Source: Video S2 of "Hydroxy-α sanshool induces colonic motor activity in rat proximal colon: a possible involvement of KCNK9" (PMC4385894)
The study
The authors mount 2-3 cm segments of proximal colon from male Sprague-Dawley rats in an organ bath of warm Krebs solution (34-35°C). They tie each end to a port, load the lumen to about 4 cmH2O, and record movement by video and intraluminal pressure with a catheter transducer at the aboral end. Drugs are added to the bath (serosal side).

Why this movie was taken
It is one of two movies pairing the video image with the pressure chart, to check one readout against the other. The label says bethanechol, a muscarinic agonist; its dose and time of addition are not given. Top: the colon in ordinary light, no fluorescent marker, scale bar 1 cm. Bottom: the pressure trace, with red bars for 2 min and 30 cmH2O; a vertical dashed line, at the left in the first frame and at the right in the last, presumably marks the current time. Playback is probably sped up. Which end is oral is not labelled.

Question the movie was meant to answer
How do visible changes in the shape and width of the colon relate in time to the intraluminal pressure trace?

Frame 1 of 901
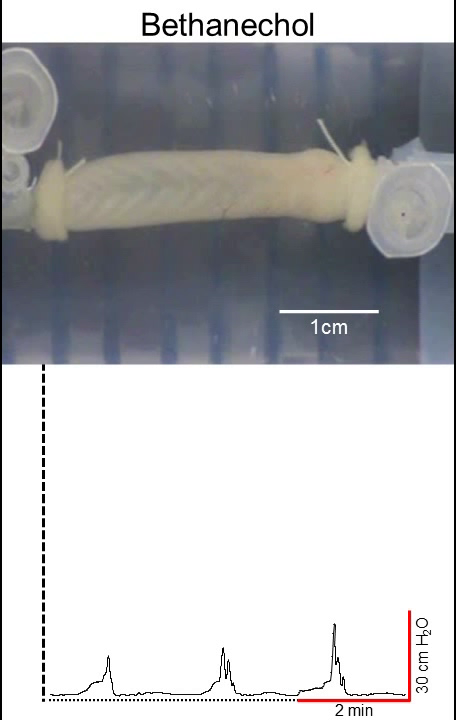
This is an isolated segment of rat proximal colon, tied at both ends around a fluid-filled lumen. Its wall has an inner circular muscle layer that narrows the tube and an outer longitudinal layer that shortens it. Interstitial cells of Cajal pace this muscle, and enteric neurons between the layers coordinate it, exciting it largely through acetylcholine and restraining it largely through nitric oxide. Bethanechol bypasses acetylcholine release: in gut smooth muscle generally, it acts mainly on M3 receptors to raise calcium and strengthen contraction. The test is whether visible wall movements account for the pressure, since a ring that does not close, or fluid that can escape, may raise it little.

At the start the muscle is between contractions. The wall is smoothly distended, about 7 mm wide, without a constricting ring, and the trace begins on a flat baseline. The cursor starts about 7 s before the drawn trace, so short lags between wall and pressure carry an error of several seconds. Oblique mucosal folds show through the wall in a herringbone typical of rat proximal colon; they fade toward one end, so the patterned end is probably oral. The pre-drawn trace holds three events about 2 min apart, each a slow ramp then a sharp peak, growing from roughly 13 to 24 cmH2O above baseline. The companion control movie, from a similar segment, shows only broad rises of about 3–6 cmH2O, so bethanechol is probably already acting, although dose and onset are unlabelled.

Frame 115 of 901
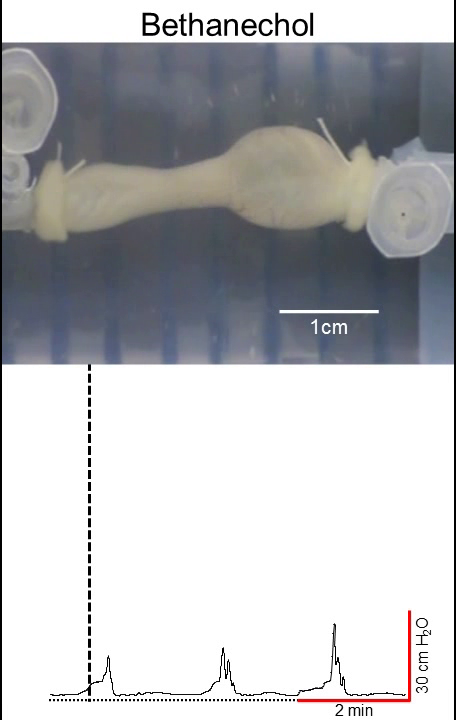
The circular muscle has launched a propagating contraction that pushes fluid toward the probable aboral end. The chart stays near baseline for roughly the first 30 s. Muscle beside the patterned end then narrows and forms a ring, whose leading edge moves to mid-segment at somewhat under 1 mm/s. The wall behind it has reopened to about 6.5 mm, so this is a travelling band of contraction, not a general rise in tone. Its direction fits the earlier orientation guess but does not prove it.

Ahead of the ring, displaced fluid swells the wall to about 10 mm, while the neck is still about 4 mm wide outside. Pressure has risen only about 3 cmH2O and is starting its ramp. The ramp therefore probably reflects filling of a compliant chamber, with some leak back through an unsealed neck possible. Passive stretch could account for the bulge; nitrergic relaxation may help. Enteric nerves may coordinate the wave, but they are not the only candidate: in whole rat colon with nerves blocked, bethanechol still evokes slow propagating contractions, so muscle and its pacemaker networks can suffice (PMC3618275). This movie tests neither.

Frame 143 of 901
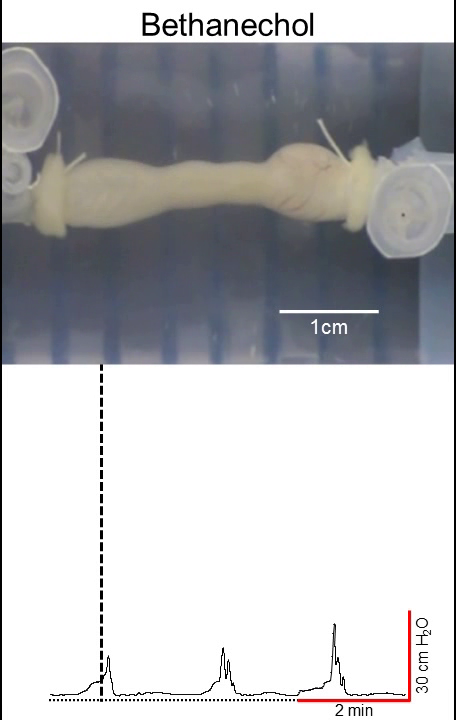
The circular muscle extends its contraction toward the probable aboral end, emptying the bulge rather than filling it further. Over about 12 s the front advances roughly 5 mm, near 0.4 mm/s and half its earlier pace, while muscle behind it stays narrow, so the ring becomes a band about 1 cm long and 4 mm wide. The bulge shortens and narrows from about 10 to 8 mm, yet pressure edges up to a shoulder roughly 4–5 cmH2O above baseline.

A smaller chamber at slightly higher pressure cannot be explained by passive filling alone; the bulge wall has probably begun to contract or stiffen. My earlier filling explanation therefore fits only the start of the ramp. If the tube is roughly round, the volume inside its whole outline falls by about a third, from 1.2 to 0.8 ml, and the patterned end widens too little to hold what the bulge loses. Most of the fluid must therefore be leaving the segment through a port, with at most some slipping back through the neck. Such escape would explain the shoulder. The sharp peak still lies about 8 s ahead, so visible narrowing precedes it.

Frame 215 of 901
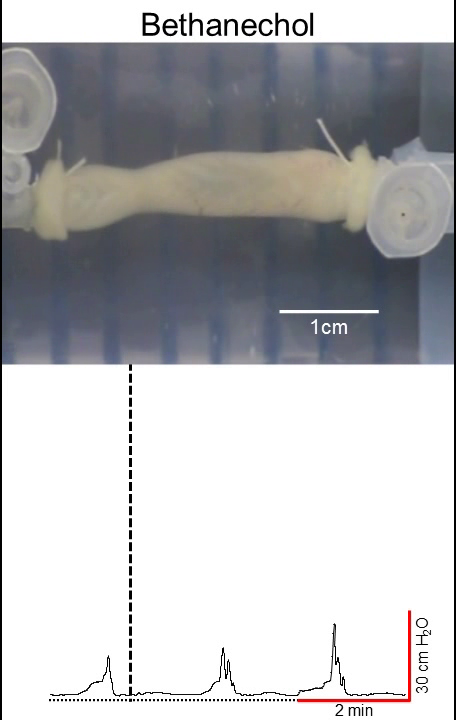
The circular muscle finishes its wave by squeezing the last aboral chamber, and this is when pressure peaks. As the band closes in on the aboral tie the bulge shrinks, and the trace rises to about 13 cmH2O above baseline. About 10 s later pressure is back at baseline although a ring under 5 mm wide still persists near the tie. A narrow wall alone therefore does not sustain pressure. The volume inside the whole outline bottoms out near 0.7 ml at about the time of the peak, roughly 40% less than when the bulge was full, so fluid has probably left through a port rather than only moving back past the ring.

The aboral muscle then relaxes and its lumen refills to about 7 mm, while the outline regains nearly 0.2 ml, so some fluid is probably returning through a port. Meanwhile muscle beside the patterned end starts a new contraction, before the terminal ring has fully opened. It is now a neck about 4.5 mm wide that has moved a few millimetres aborally while the wall behind it reopens. The pressure stays flat, probably because the relaxed, open colon ahead absorbs the displaced fluid. The next large peak is still about 100 s away, so contractions may recur more often than large peaks.

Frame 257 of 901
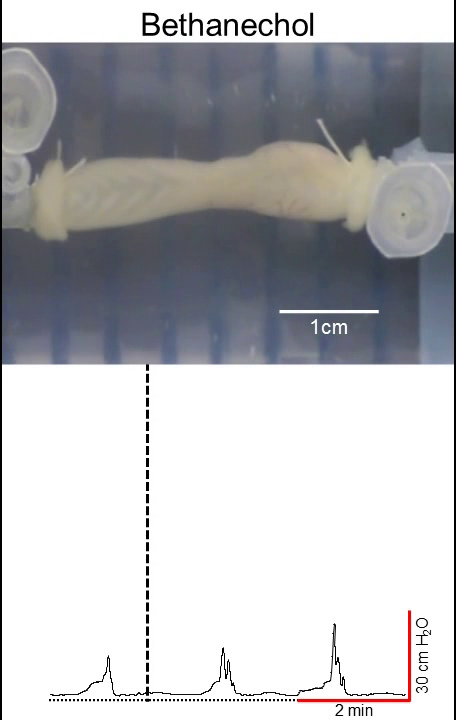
The circular muscle carries its second contraction more than halfway toward the aboral end, yet generates almost no pressure. Over about 18 s the neck travels roughly 8 mm, tightens to about 4 mm, then slackens to nearly 5 mm as its advance slows. The muscle behind it relaxes and the lumen there refills to about 7 mm, with the mucosal folds showing again, so this is a travelling wave of contraction and relaxation.

Ahead of it, displaced fluid widens the colon to about 8 mm while the trace stays within about 1 cmH2O of baseline. During the first wave, a similarly wide chamber held 4–5 cmH2O, which strengthens the earlier inference that its wall had begun contracting or stiffened; here the wall is probably still relaxed and compliant. The loosening neck may also let fluid slip back. Visible propagation can therefore occur nearly silently at the transducer; whether this wave is fading or only pausing is not yet clear.

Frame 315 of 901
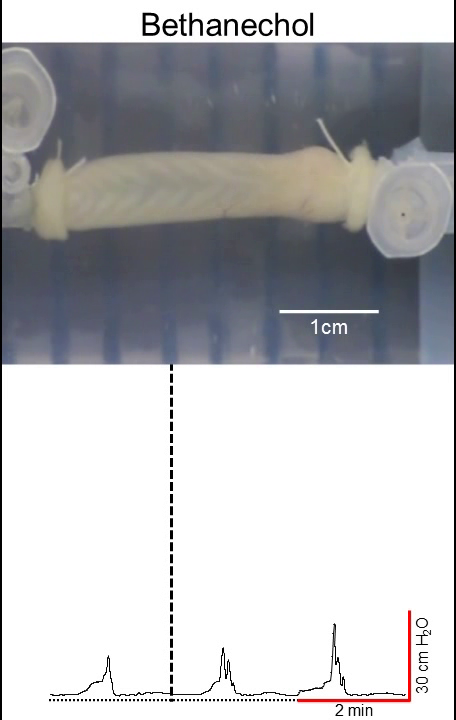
The circular muscle's second wave fades before reaching the aboral tie. The neck first advances about 5 mm in 8 s and briefly tightens, so the earlier slowing was only a pause. Over the next 17 s it creeps only about 2 mm and slackens from roughly 5 to 6 mm wide, leaving a shallow dent about 7 mm short of the tie. Behind it, relaxing muscle lets the lumen refill to about 7 mm, and the mucosal folds become visible past mid-segment.

The chamber ahead shortens, but its wall stays nearly 8 mm wide and never squeezes down as in the first wave. Pressure makes only a low swell of about 1 cmH2O, then settles to baseline, probably because fluid slips back through the opening neck. Together, the two waves suggest that a large peak requires strong contraction of the terminal segment. That muscle may be recovering from its last contraction or held in check by nitrergic nerves; this movie tests neither.

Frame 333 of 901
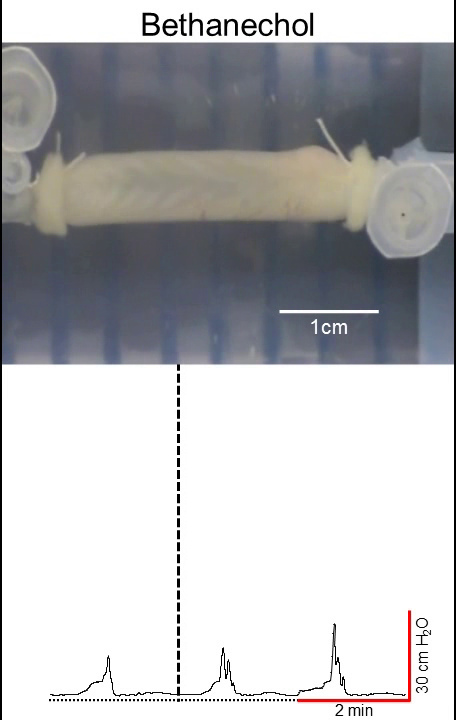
The circular muscle completes its relaxation after the failed second wave, returning the segment to its between-contractions state. Over about 8 s the shallow dent short of the aboral tie opens from about 6 to 7 mm. The chamber ahead loses its slight bulge, leaving one nearly even tube about 7 mm wide. The lumen is now openly continuous, so fluid has probably spread back along it; pressure stays at baseline. The enclosed volume holds at about 1.1 ml, which supports the earlier view that the wave faded through relaxation rather than by emptying the terminal chamber.

Next to the oral tie the wall is as wide as before, about 7 mm, so no new contraction has started there. The trace does not begin its next ramp for roughly 25 s, which leaves room for a ring to form first.

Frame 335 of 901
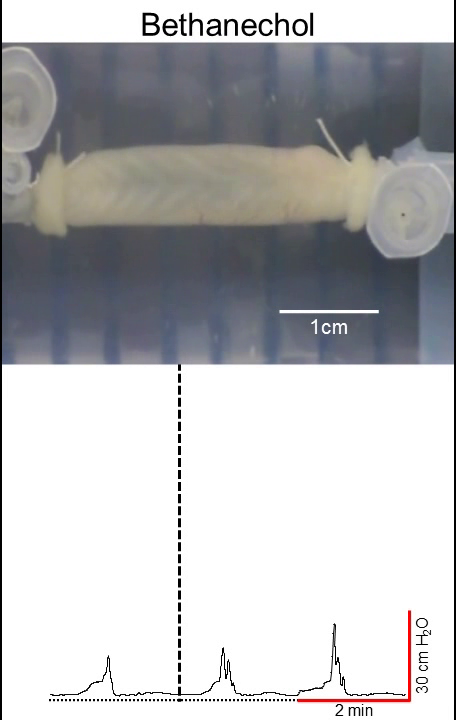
The whole segment distends at once, with no contraction involved. Within roughly 1 s, the mid-segment widens from about 7 to 8 mm, the mucosal folds stand out more clearly, and no ring appears. The two ends do not narrow to compensate and the tied length barely changes, so the lumen has probably gained fluid, roughly 0.2 ml or about a fifth of the volume inside the outline. Muscle relaxation alone cannot widen a sealed tube. It would need inflow, either drawn in through a port as wall tone drops or added by the experimenter; a cut in the video is also possible, given how abrupt the change is.

Pressure stays at baseline, which, if video and trace are continuous, means relaxed muscle accommodates this volume with almost no added tension. Width is therefore as poor a guide to pressure as narrowing was.

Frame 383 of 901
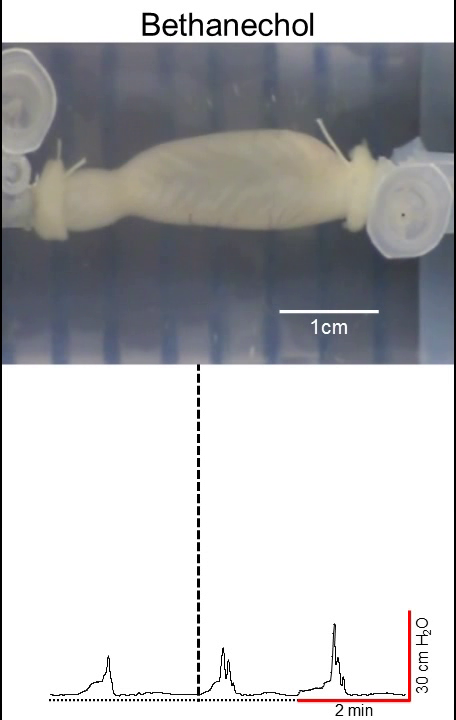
The circular muscle beside the oral tie launches a third contraction, about 75 s after the second reached a similar stage. The wall there first stays open at about 7 mm for some 10 s, then narrows, until a neck just over 5 mm wide lies about 5 mm from the tie.

Most of the widening ahead, from about 8 to nearly 10 mm, comes before a clear ring forms, and the volume inside the whole outline grows from about 1.35 to 1.65 ml. The narrowed end cannot supply that, so inflow has continued, making a simple video cut less likely. Stretch can trigger ascending excitation and descending inhibition in the gut generally, so this filling may have helped start the wave, but recurrent pacing would also fit.

Pressure is still at baseline and leaves it about 3 s later on the trace, so visible contraction again leads it. A chamber this wide accompanied about 3 cmH2O in the first wave, so the aboral wall is probably more relaxed now.

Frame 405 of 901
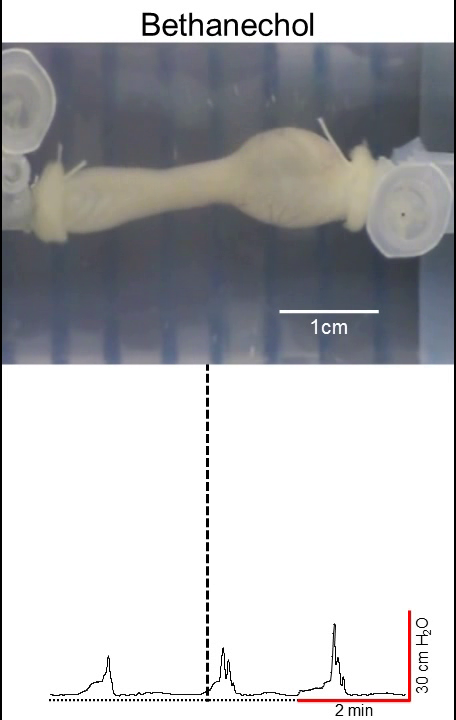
The circular muscle drives its third contraction past mid-segment, shortening the chamber it pushes against. In about 10 s the leading edge advances roughly 10 mm, near 1 mm/s. The neck tightens from about 5 to 4 mm and trails a narrow band about 1 cm long, so muscle behind the front holds its contraction before relaxing. Only beside the oral tie has the wall reopened, to about 6.5 mm, with folds reappearing.

The aboral chamber falls from about 23 to 12 mm long, yet stays about 10 mm wide instead of swelling. If the tube is roughly round, the volume inside the whole outline falls from about 1.6 to 1.1 ml, far more than the oral side regained, so fluid has probably left through a port, though which one is unclear. Earlier distension could be the reverse exchange. Such escape, with a compliant aboral wall, would explain why pressure has risen only about 1–2 cmH2O; the peak is still about 17 s ahead.

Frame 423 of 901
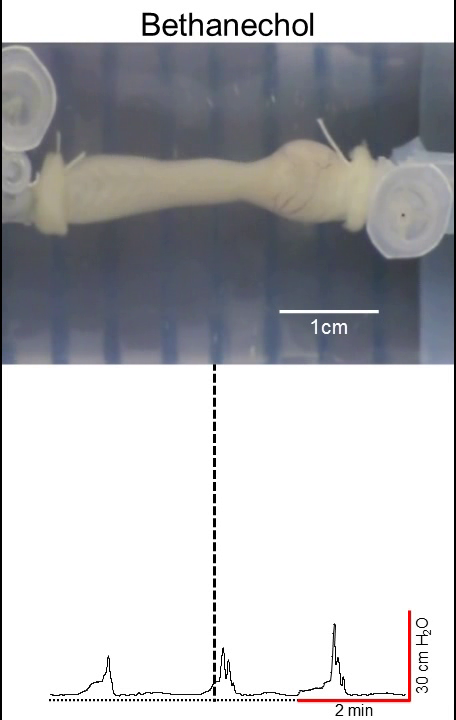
The circular muscle is now squeezing the aboral chamber as well as pushing toward it, the step the failed second wave lacked. In about 8 s the neck advances roughly 3–4 mm, slower than before, and stays near 4 mm wide. The chamber holds close to 10 mm for the first few seconds, then narrows steadily to about 8 mm as it shortens to about 8 mm.

Pressure meanwhile climbs from about 1–2 to 4 cmH2O above baseline, so the terminal wall has probably moved from passive yielding to active contraction. This repeats the first wave's shoulder and supports terminal contraction as the requirement for a large peak, which is still about 9 s away.

Behind the neck, relaxing muscle lets the lumen widen only slightly, with folds faintly visible near the oral tie. That gain looks too small to hold all the expelled fluid, so escape through a port, most simply the aboral one, remains likely and probably blunts the rise.

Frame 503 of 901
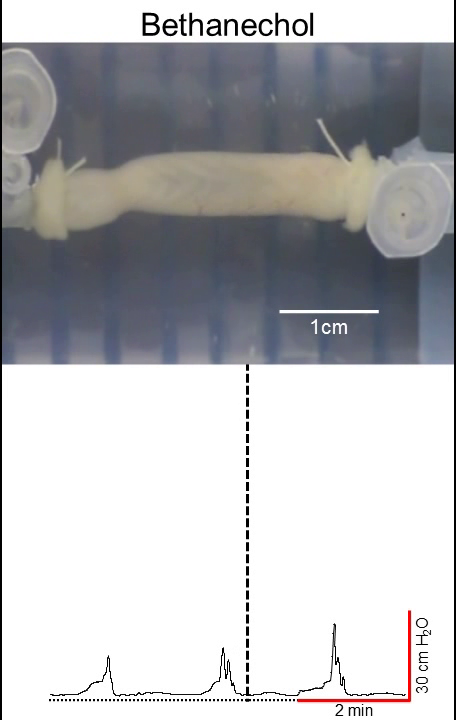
The terminal circular muscle completes the squeeze, and pressure peaks when the last chamber has already shrunk. The chamber narrows from about 8 to roughly 6.5 mm as the trace shoots up; its outline then changes little through two peaks, about 16 and 12 cmH2O above baseline. The muscle is therefore probably building tension with little further shortening, perhaps in two bursts, so outer width misses much of the force. Pressure falls as the wall behind reopens, and reaches baseline while a shallow waist remains, as in the first wave.

The segment then relaxes to about 6.5 mm, and the volume inside its outline is about half what it was when this wave began, supporting net fluid loss through a port.

Before that waist fully disappears, muscle beside the oral tie starts a fourth contraction, now a neck about 5 mm wide. It appears about 50–55 s after the third reached a similar stage, at flat pressure. The next large peak is over 90 s away, so this wave may prove nearly silent, like the second.

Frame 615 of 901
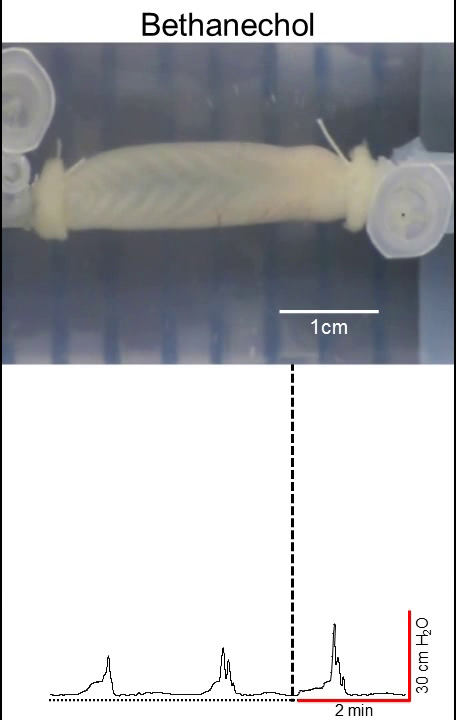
The circular muscle's fourth contraction fails even earlier than the second, so the segment again alternates a propulsive wave with a nearly silent one. The neck tightens to about 4 mm and advances about 4 mm in the first 16 s. It then reopens over the next 25 s, leaving a shallow groove that creeps only to about mid-segment before it vanishes. The wall ahead stays 7–8 mm wide, and pressure makes only a swell of about 1 cmH2O, presumably because open, relaxed muscle takes up the displaced fluid. Refractoriness or nitrergic restraint after a strong wave could produce this alternation. So could low filling: this wave and the second each began with about 0.8 ml inside the outline, against 1.2 ml for the first and nearly 1.7 ml for the third.

In the last 2–3 s the tube fattens without a ring, from about 6.6 to 8.3 mm near mid-segment, and the folds sharpen while pressure stays at baseline. This repeats the earlier distension after the second wave, and it builds over several frames, making a video cut less likely; relaxed muscle is probably admitting fluid through a port, although injection remains possible. The next ramp starts in about 5–7 s, so filling again precedes a large peak, consistent with stretch helping to trigger it.

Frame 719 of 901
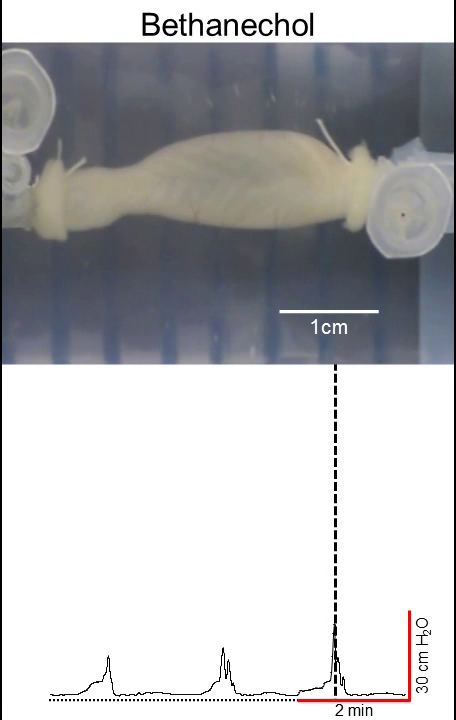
The circular muscle beside the oral tie starts a fifth contraction just as the trace reaches its largest peak, about 24 cmH2O above baseline, reversing the earlier order. The lumen first fills to over 9 mm within about 7 s. Pressure steps up by about 1.5 cmH2O as that rapid filling ends, unlike the earlier distension, and then ramps to a shoulder near 4.5 cmH2O over roughly 30 s without a ring. A neck just under 5 mm wide forms only in the last 8 s, and the chamber ahead, about 2 cm long, stays near 10 mm wide.

During the third wave a chamber this wide held only 1–2 cmH2O. Either the whole wall is now tensing without shortening around a fuller lumen, or video and trace have slipped by about 30 s. The step at the end of filling fits tensing without slip. The roughly 95 s since the fourth neck formed, against 50–75 s before, fits slippage but could be a longer pause. I should therefore no longer call terminal squeezing a requirement for a large peak. If the chamber empties later at baseline pressure, slippage becomes likelier.

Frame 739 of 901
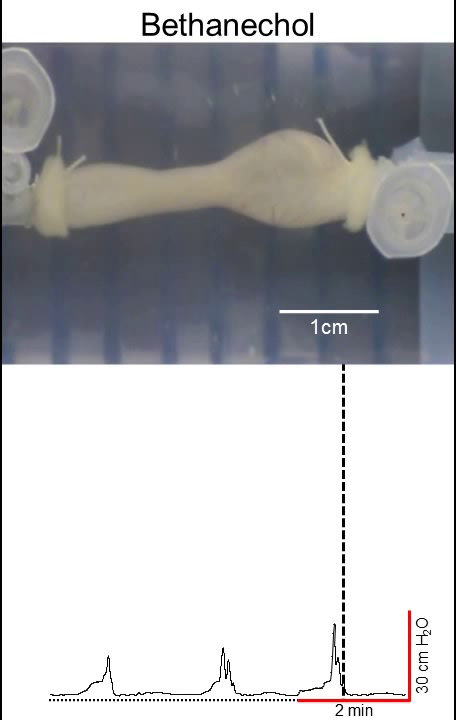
The circular muscle carries its fifth contraction past mid-segment as pressure collapses. In about 9 s the leading edge advances roughly 9 mm, near 1 mm/s, and the neck tightens from just under 5 to about 4 mm, while muscle behind it stays narrow in a band about 1 cm long. The aboral chamber shortens from about 2 cm to 12 mm but remains nearly 10 mm wide, so fluid has probably left through a port, as in the third wave.

The trace meanwhile drops from its 24 cmH2O peak to a last small bump about 6 cmH2O above baseline. The third wave had this same shape about 17 s before its peak; here it comes about 10 s after. Fluid escape with falling wall tension could lower pressure, but a slip of roughly 25–30 s between video and trace now looks more likely. My retreat from terminal squeezing was therefore probably premature, though the chamber must still empty to test this.

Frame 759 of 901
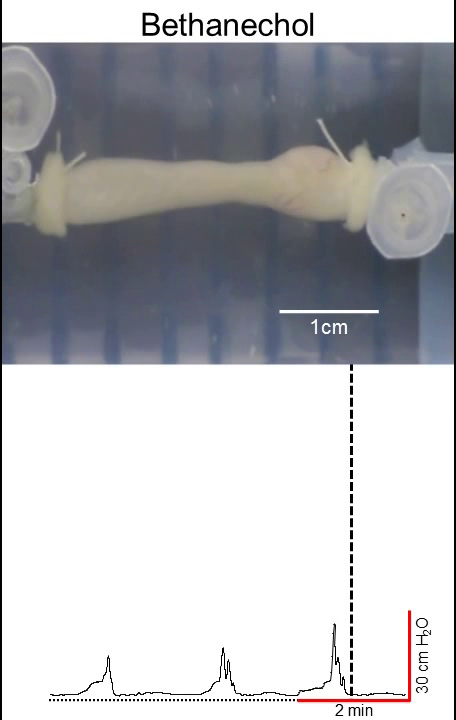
The circular muscle is now squeezing down the terminal chamber, the step that came with rising pressure in waves one and three, yet the trace lies at baseline. In about 9 s the leading edge advances roughly 5 mm, slower than before, and the neck stays about 4 mm wide. The chamber narrows from nearly 10 to about 7.5 mm and shortens to under 8 mm. Serosal vessels become conspicuous on it, perhaps gathered as the wall shortens.

The third wave had this shape about 9 s before its peak; this one has it about 19 s after, the same 27 s or so of offset as at the previous stage. The fifth wave is thus an almost exact copy of the third in shape and pace. Such a copy at opposite pressures favours a slip between video and trace, although a constant offset alone would also arise if the fifth wave simply ran late at the same speed, and unobstructed outflow through the port could empty the chamber silently. I therefore return to terminal squeezing as the likely source of large peaks, with wall tensing without shortening now the less likely explanation for the largest one.

Behind the neck the wall reopens only slightly, so much of the fluid has probably left the segment.

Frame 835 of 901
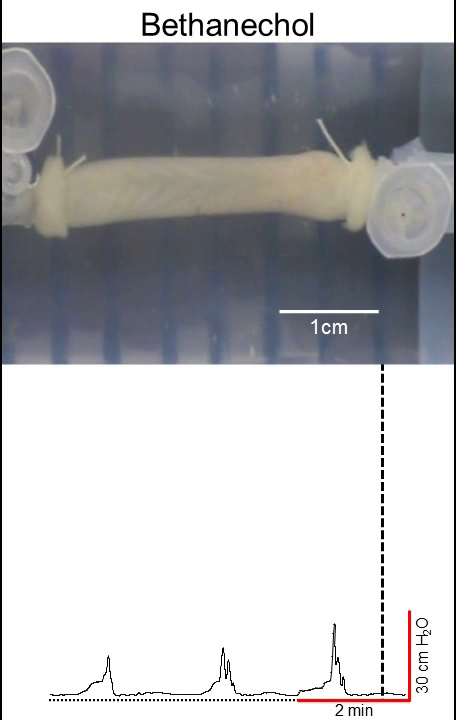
The terminal circular muscle finishes the fifth wave and the segment relaxes, with pressure at baseline throughout. In the first 6 s or so the last chamber narrows from about 7.5 to 6.5 mm. Its outline then barely changes for about 11 s, while the neck beside it holds at about 4 mm. Over the next 17 s the neck reopens, leaving a tube 6–6.5 mm wide with a shallow waist of about 5.5 mm near the aboral tie, and the folds return from the oral side.

During the third wave, this static-outline phase carried both pressure peaks, when muscle was probably tensing without much shortening. Shifting the trace by the same 27 s or so would put its largest peak in this phase and the return to baseline as the waist opens. Silent emptying therefore supports slippage, although free outflow through the port remains possible.

The tube is far narrower than the nearly 10 mm before this wave, and the volume inside its outline has fallen by more than half, so fluid has probably left it. The trace shows only a swell under 1 cmH2O, and no new ring has formed beside the oral tie.

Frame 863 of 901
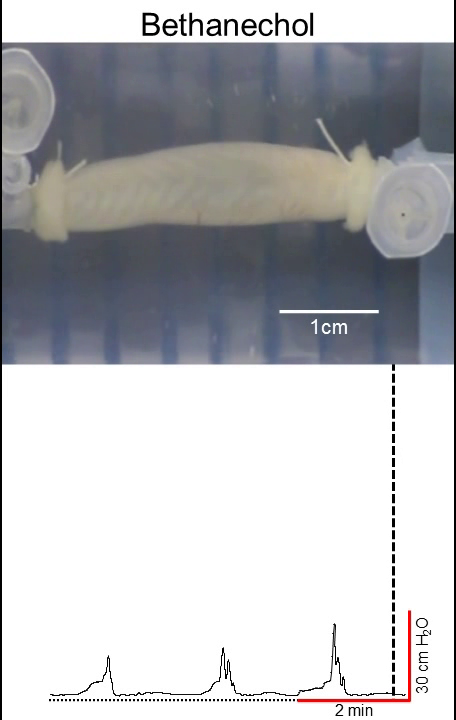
The circular muscle finishes relaxing, and then the resting segment suddenly fills. Over the first 10 s or so, the last shallow waist near the aboral tie smooths out, leaving a tube about 6.5 mm wide. Within the next 2 s or so, mid-segment swells to just over 8 mm and the folds there spread into a clear herringbone, while the tied ends barely change. No ring forms to displace fluid from elsewhere, so the lumen has probably gained volume through a port.

This is the third such distension, each coming roughly 2 min after the last. The earlier two followed failed waves, but this one directly follows a strong wave, so a silent contraction is not needed first. The spacing fits recurrent refilling of an emptied colon, either from a connected reservoir or by the experimenter; a video cut remains possible.

Pressure stays at baseline, and would with the suspected 27 s shift too, again suggesting that relaxed muscle accommodates volume with little tension. Whether this stretch triggers a sixth wave is not yet visible.

